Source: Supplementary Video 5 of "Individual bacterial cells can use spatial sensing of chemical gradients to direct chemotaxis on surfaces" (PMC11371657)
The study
The authors use microfluidics, cell tracking and fluorescent reporters to ask how Pseudomonas aeruginosa cells attached to a surface, which move by extending and retracting type IV pili (twitching), sense chemical gradients.

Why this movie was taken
It is one of 16 fields of view in which cells are exposed to a spatial gradient of succinate, a chemoattractant, whose direction is switched by 180° during filming. The cells are a ΔpilT strain expressing PilT-YFP (white/grey), a fusion to the pilus retraction motor; bright spots are local accumulations of it. False-colour blue is a dye which, in this movie, labels the medium without succinate (0 mM); the undyed medium holds 2 mM. The bottom arrow points towards increasing succinate. Flow runs from top to bottom. Single panel; YFP images about 2.5 min apart; printed clock 0 to 50 min; scale bar 10 µm. The movie pauses at times, and the authors label selected cells.

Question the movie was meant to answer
What happens to the PilT-YFP distribution and the movement of cells, especially stationary ones, around the change in gradient direction?

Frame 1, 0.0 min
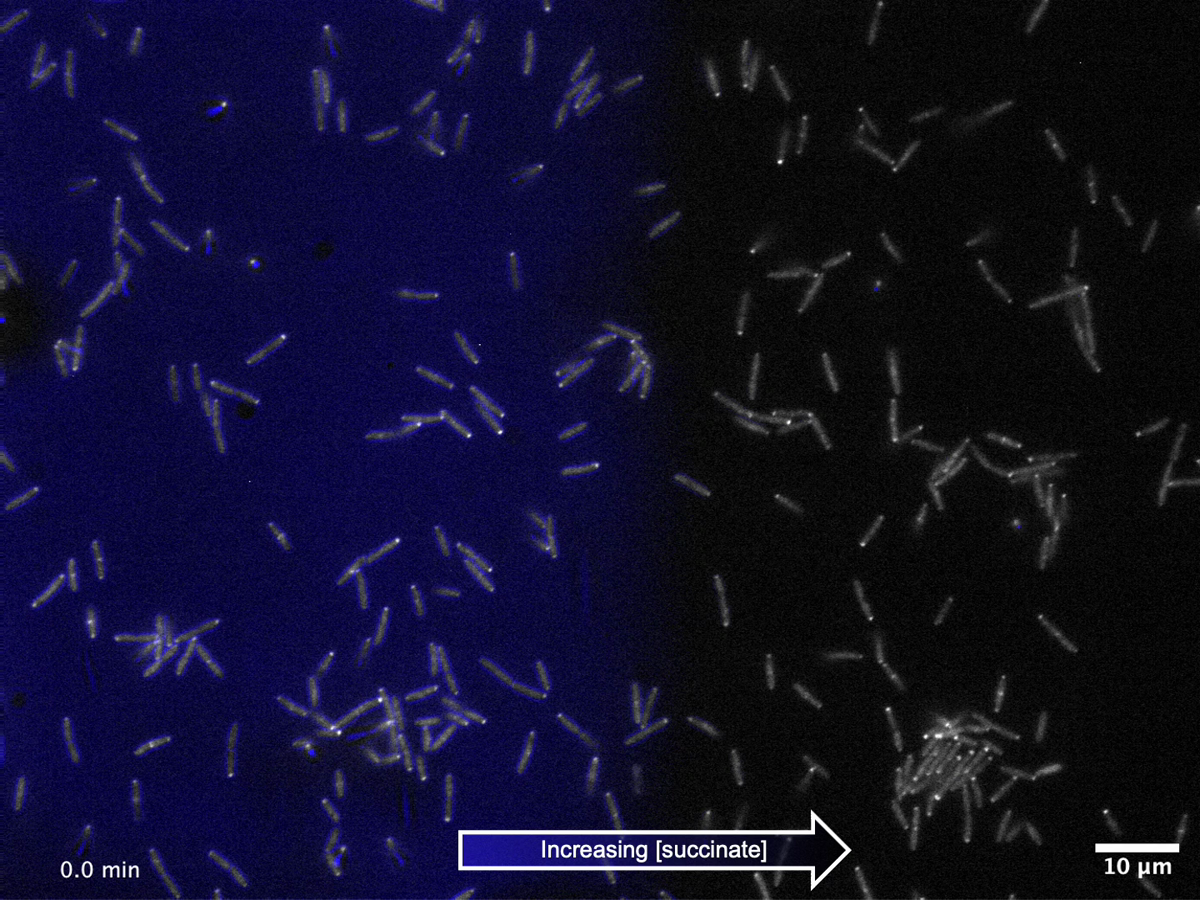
These are rod-shaped *P. aeruginosa* cells attached to a surface under flow. They twitch by extending type IV pili from a pole, letting the tips attach, and reeling them in with the retraction ATPase PilT, so a cell is pulled toward its active pole. In other work, cells reverse by moving pilus activity to the opposite pole, and the Pil-Chp system helps control this (PMC12632253). PilT-YFP replaces the native motor, so a polar spot shows where motor has gathered, though not that a pilus is retracting there.

Succinate-free and 2 mM streams flow side by side and mix by diffusion. The dye falls from 90% to 10% over about 17 µm, so cells lying there face the steepest gradient. Cells deeper in either stream probably face a shallower one, which the dye image, black at low signal, cannot rule in or out. Reversing the gradient asks whether a cell that stays put relocates PilT. If it does, the cell could be comparing concentrations along its own length, although the switch also changes concentration over time.

At the start, polarity is mixed: many cells carry one bright polar PilT-YFP spot, others have spots at both poles or only diffuse signal, and a few have a mid-cell spot, possibly at a division site. Cells lie singly, in chains and in one dense clump on the succinate-rich side; about half of the isolated rods lie within 30° of the flow and so mostly across the gradient. One frame cannot show which are moving.

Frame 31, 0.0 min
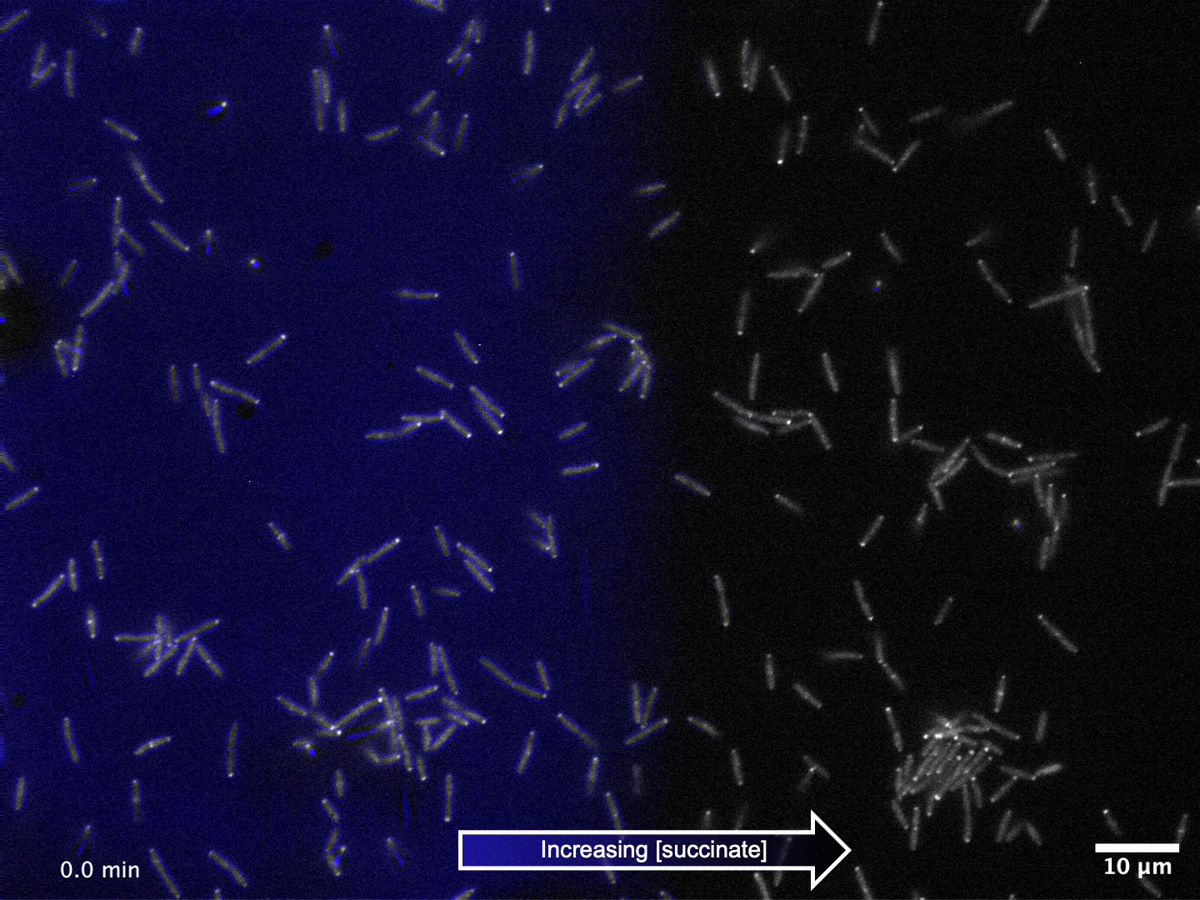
The cells have not changed, because no biological time has passed: the movie is held at clock 0.0 min, and every cell keeps the same position and the same PilT-YFP spots. This stillness therefore does not show that the cells are stationary or that their polarity is stable. Pili extend and retract within seconds, so even a short real interval could have included pulling that this hold cannot reveal.

The held image does set the baseline for the reversal. The most informative cells are the isolated ones near the dye's fading edge that carry a clear spot at one pole, since any later move of PilT to the opposite pole can be read against the known gradient direction. Cells in clumps and chains are harder to interpret, because neighbours can push them or anchor their pili, and touching poles blend their signals.

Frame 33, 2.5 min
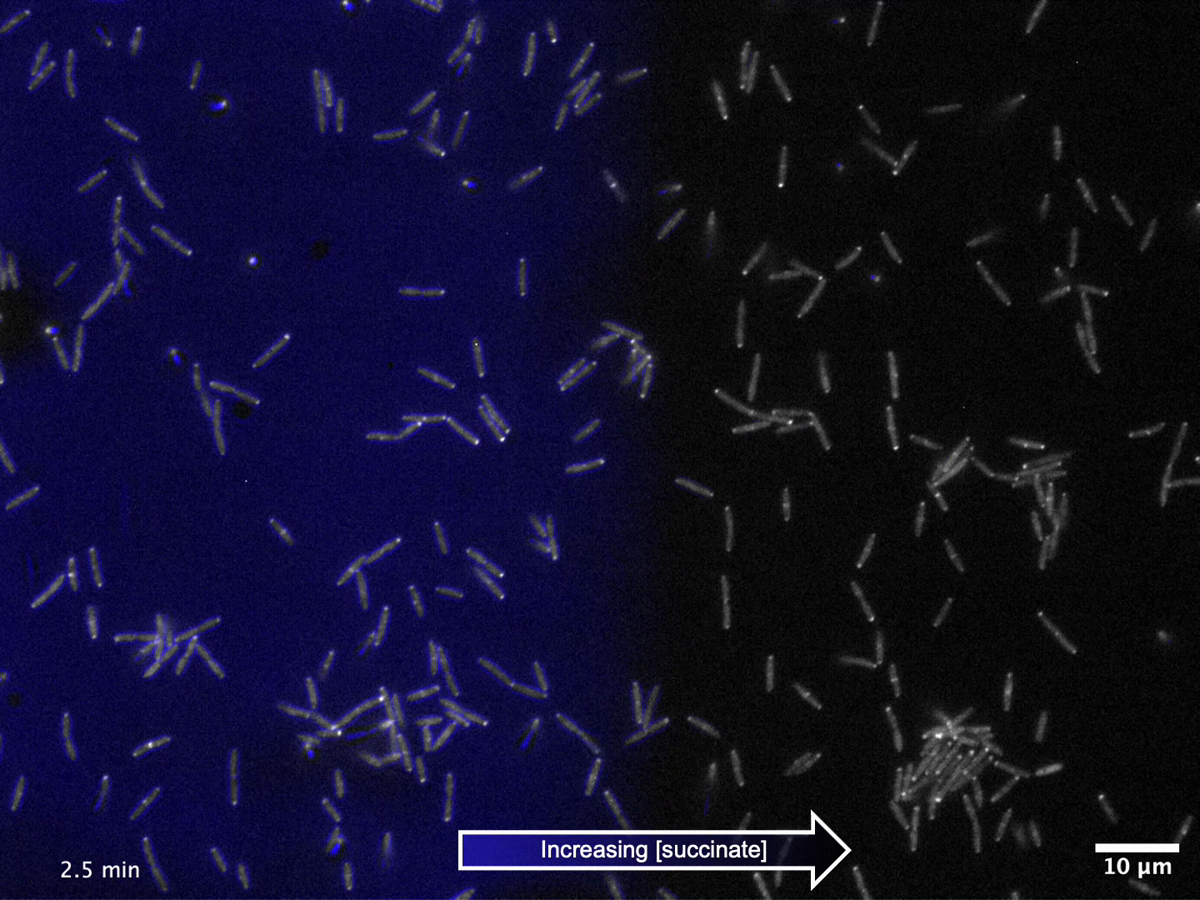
Some cells are now twitching under the original gradient, and those that travel go mainly toward succinate. Of the isolated rods that can be followed, seven move more than about 0.7 µm up the gradient and only one down it, while most clumped and chained cells stay put. The bias shows on both sides of the dye edge, so it is not confined to the steepest gradient, though one interval gives few cells. A cell below the chain beyond the dye edge swings at one end, and a tilted cell nearby, previously focused only at its bright pole, now lies flatter. Intermittent pilus pulling could do this, although flow or passive wobbling of a cell held at one end could too.

Polar PilT-YFP persists in both travelling and nearly stationary cells. An isolated cell on the succinate-rich side, its neighbour now gone, advances nearly 3 µm downstream with its bright pole leading. One on the dyed side keeps its bright pole facing up the gradient while shifting only about half a micrometre that way. Motor accumulation therefore need not produce much net movement. I see no coordinated PilT relocation, and 2.5 min sampling could miss brief reversals.

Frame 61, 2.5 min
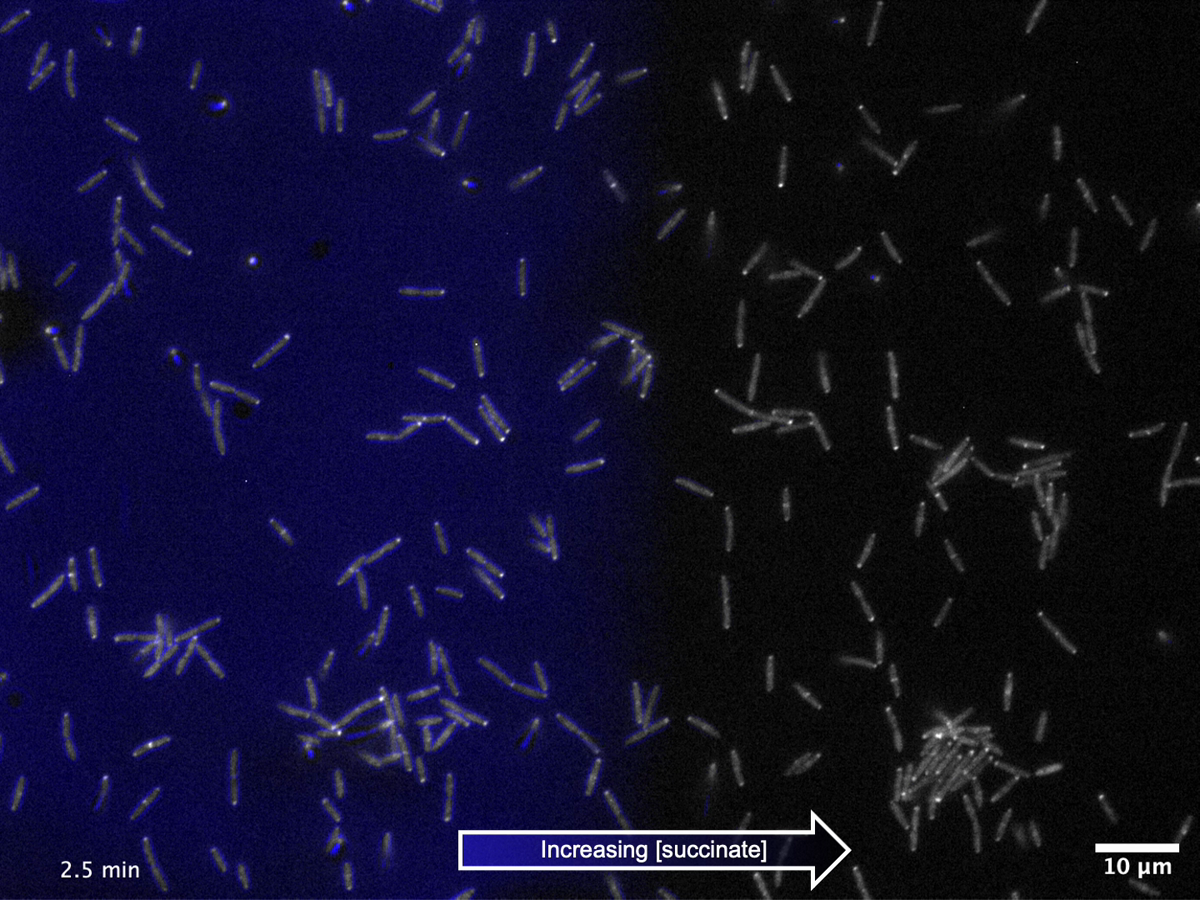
The cells have not visibly changed, because the movie is held at clock 2.5 min: every rod and PilT-YFP spot stays in place, and the gradient keeps its original direction. The hold therefore says nothing new about twitching, or about how long a motor cluster stays at one pole.

The held image does show that polarity is biased across the population even though it is weak evidence in any one cell. Among isolated rods tilted toward the gradient and carrying one clearly brighter pole, about 21 have that pole on the up-gradient side and 6 on the down-gradient side. That is what a population already pulling toward succinate would look like. A single bright up-gradient pole could still reflect chance orientation, pole age or recent movement, and roughly a fifth of the polarised rods point the other way. Relocation of PilT within the same stationary cell after the reversal would be stronger evidence than which way its bright pole points now.

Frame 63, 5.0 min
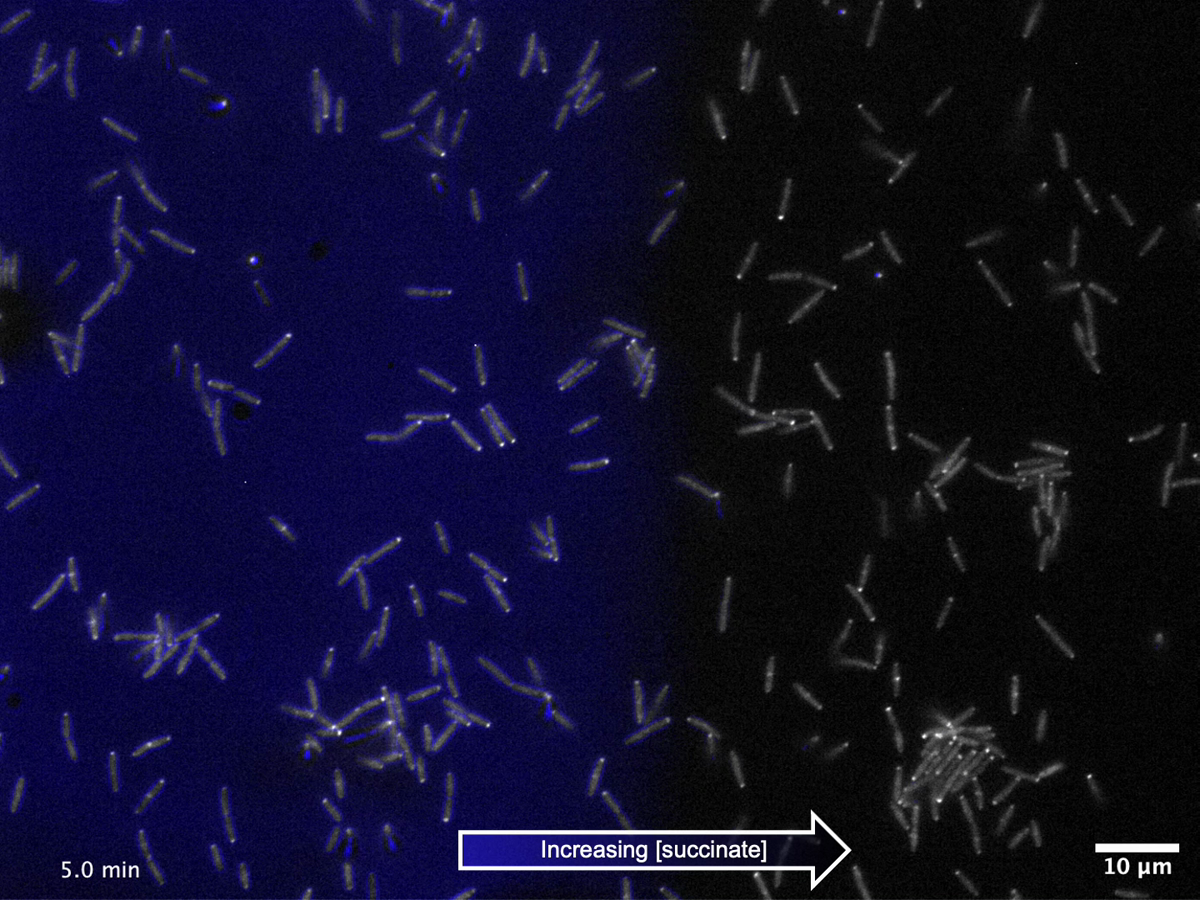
The cells keep moving mainly up the original gradient: among isolated rods that shift noticeably along it, seven go toward succinate and one away. One cell shows polarity matched to movement without following that trend. The isolated cell on the succinate-rich side with a bright downstream pole has advanced nearly 4 µm with that pole leading. PilT-driven retraction there could explain it, but flow points the same way, and the path runs across the gradient rather than up it.

The dyed-side cell with its bright pole toward succinate creeps another half micrometre or so that way, so its motor cluster has persisted for at least 5 min with little net movement. One previously tilted cell beyond the dye edge now lies flatter, with both poles in focus. Several lone cells have vanished and others appeared, probably through detachment and attachment, although fast twitching between frames could contribute. Most clumped cells stay put, and I see no coordinated PilT relocation, so these remain pre-reversal controls.

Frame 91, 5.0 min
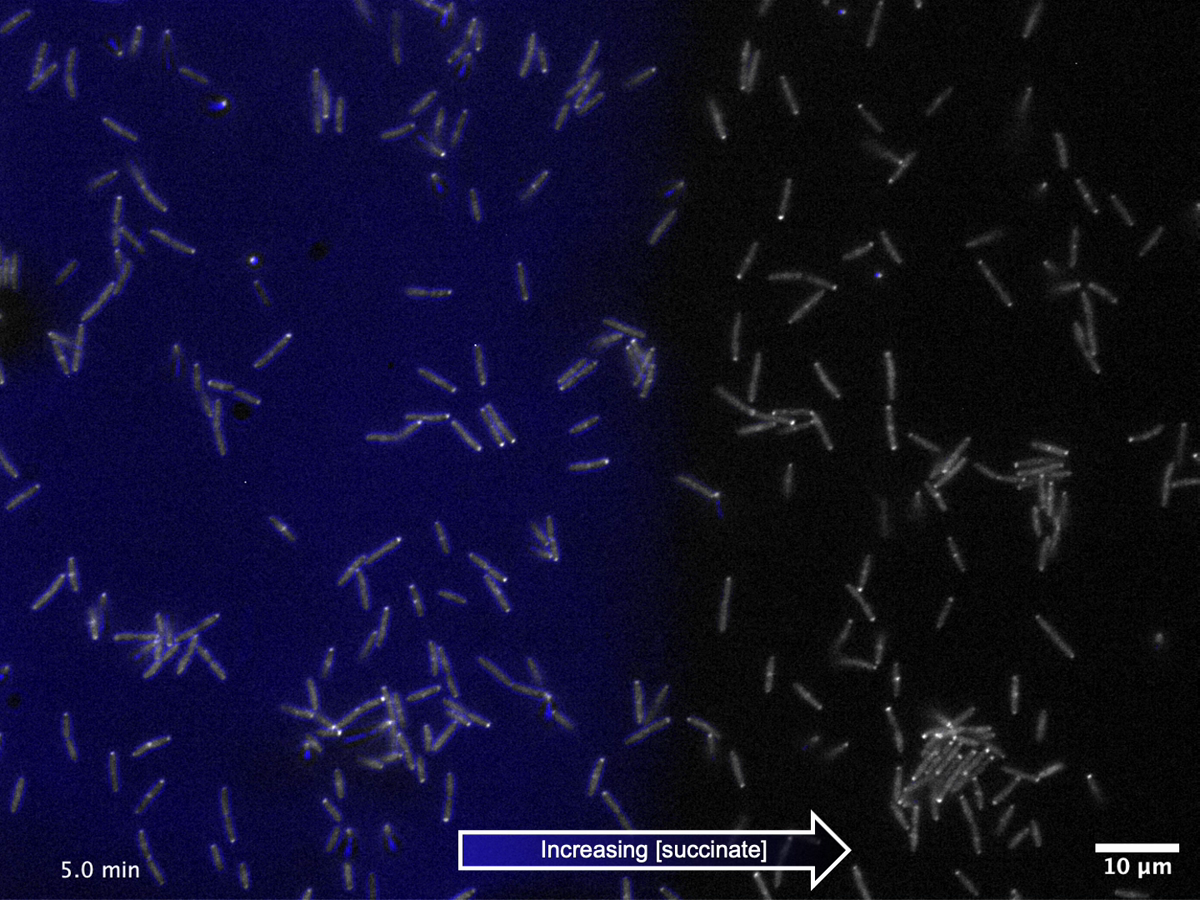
The cells have not changed: the movie is held at clock 5.0 min, with every rod and PilT-YFP spot in place and the original gradient direction unchanged. The hold adds nothing about twitching or motor turnover.

The held image does show that a cell's orientation limits what it could sense along its body. About half of the isolated rods lie within 30° of the flow and so mostly across the gradient, leaving little succinate difference between their poles. Even so, a modest tilt matters: a pair of side-by-side cells on the dyed side have bright poles that are downstream but also sit about 2 µm farther up the gradient than their dim poles, so flow and gradient cannot be separated there. By contrast, the creeping dyed-side cell lies nearly along the gradient and within the dye's fade, its bright pole only about 3 µm from the half-dye point and facing succinate. If cells compare concentrations between their poles, cells like this should be the most informative after the reversal.

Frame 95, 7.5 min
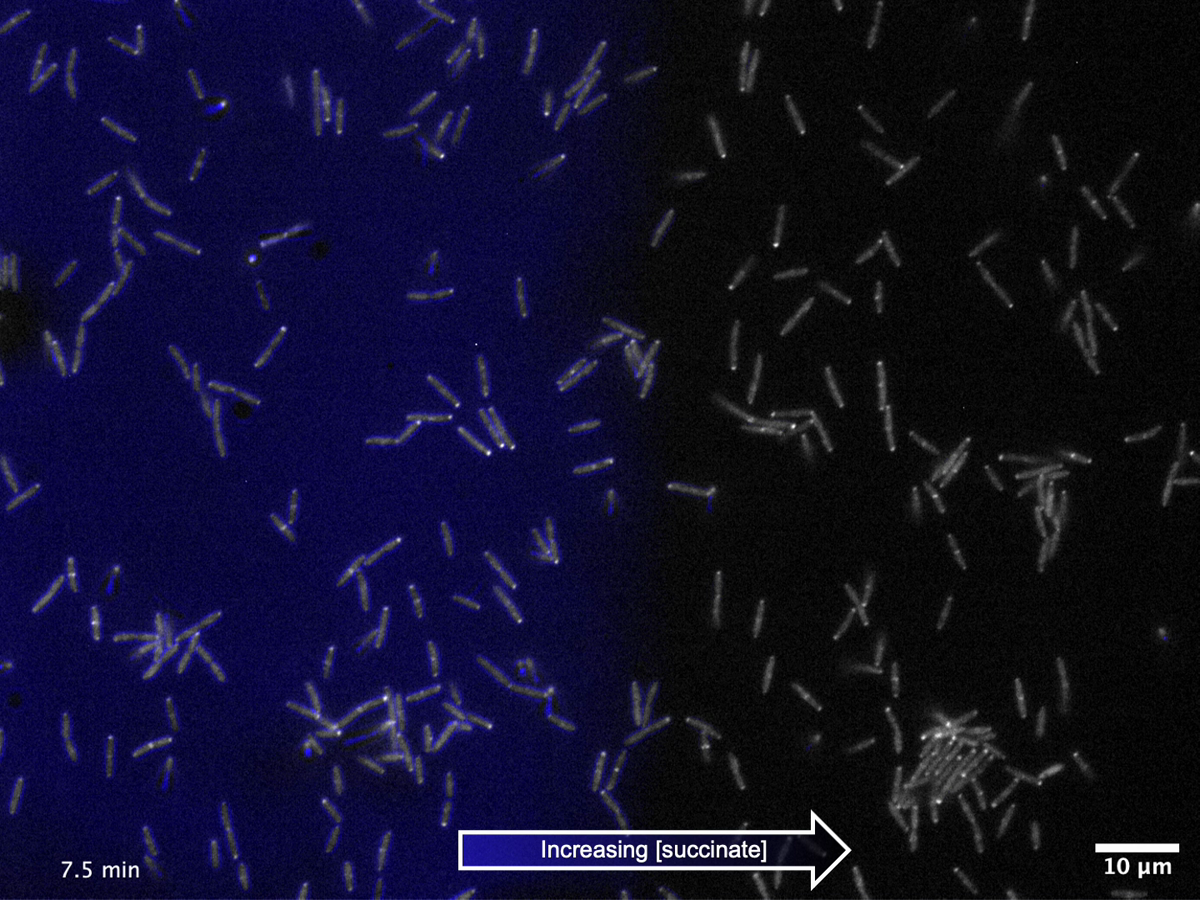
PilT-polarised cells are still moving individually, up to about 3 µm in this interval, with the gradient in its original direction. The isolated succinate-side cell advances another 3 µm or so with its bright downstream pole leading, so its motor polarity and heading have persisted across two intervals. On the dyed side, a lone rod beside the side-by-side pair slides about 1 µm toward its bright pole, obliquely downstream and up-gradient. PilT-driven retraction fits both, but flow could contribute. The creeping dyed-side cell again gains roughly half a micrometre toward succinate and keeps its bright pole.

At the dye edge, a cell carrying debris swings and shifts about 1 µm down-gradient, and a spot becomes clear at its formerly blurred down-gradient pole. That could be new PilT accumulation, or simply the pole settling into focus. The dye edge itself has retreated 2–3 µm, so nearby cells probably saw a slight succinate rise, but I see no coordinated repolarisation.

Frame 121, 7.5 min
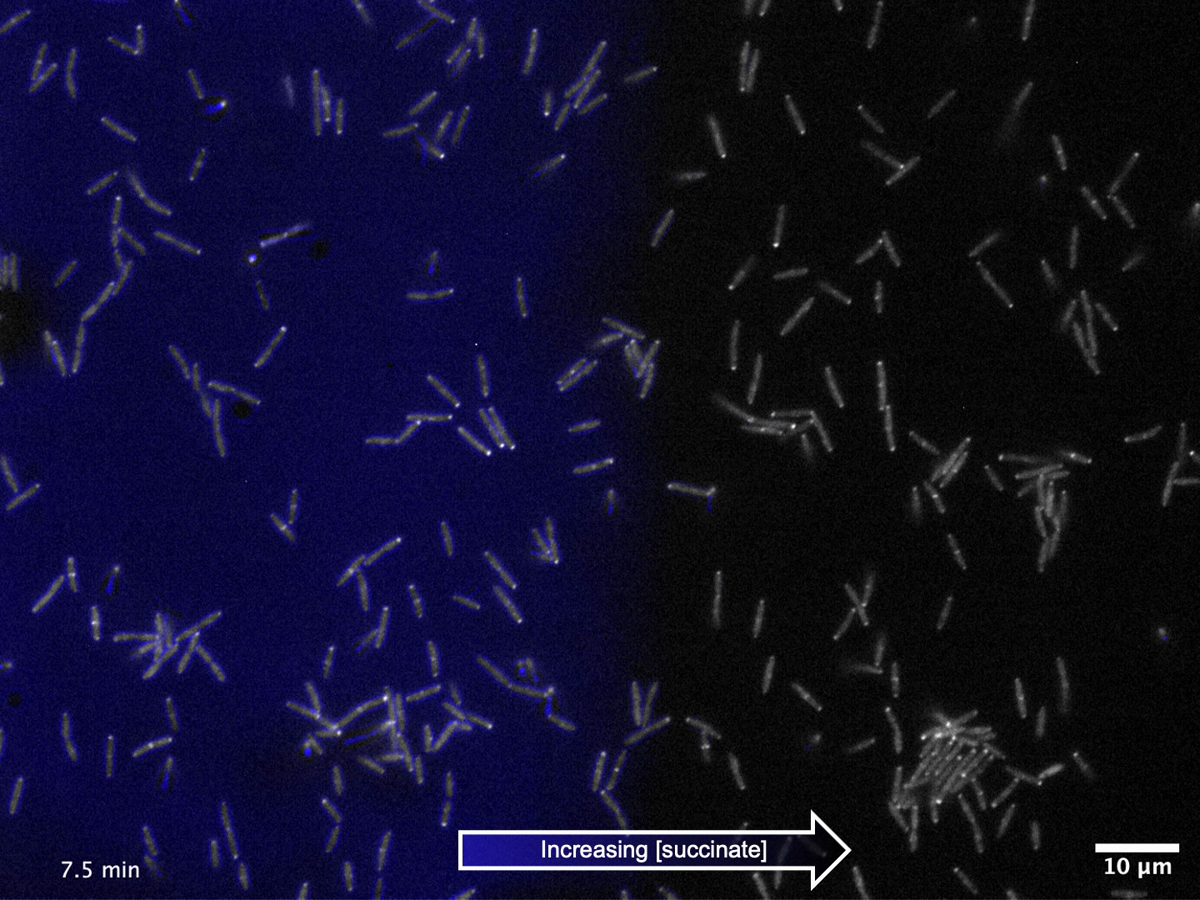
The cells have not changed: the movie is held at clock 7.5 min, with every rod and PilT-YFP spot in place and the original gradient direction unchanged. The hold adds nothing about movement or how long motor clusters persist.

The held image does show a complication for reading polarity. Near the clump deep in the succinate-free stream, a couple of short rods have PilT-YFP concentrated close to mid-cell rather than only at a pole. If these spots mark division sites, which is a guess since no constriction is clear here, separation would place motor at the daughters' new poles. A daughter could then look newly polarised without having responded to succinate, so a relocation after the reversal is more convincing in a cell that has not recently divided.

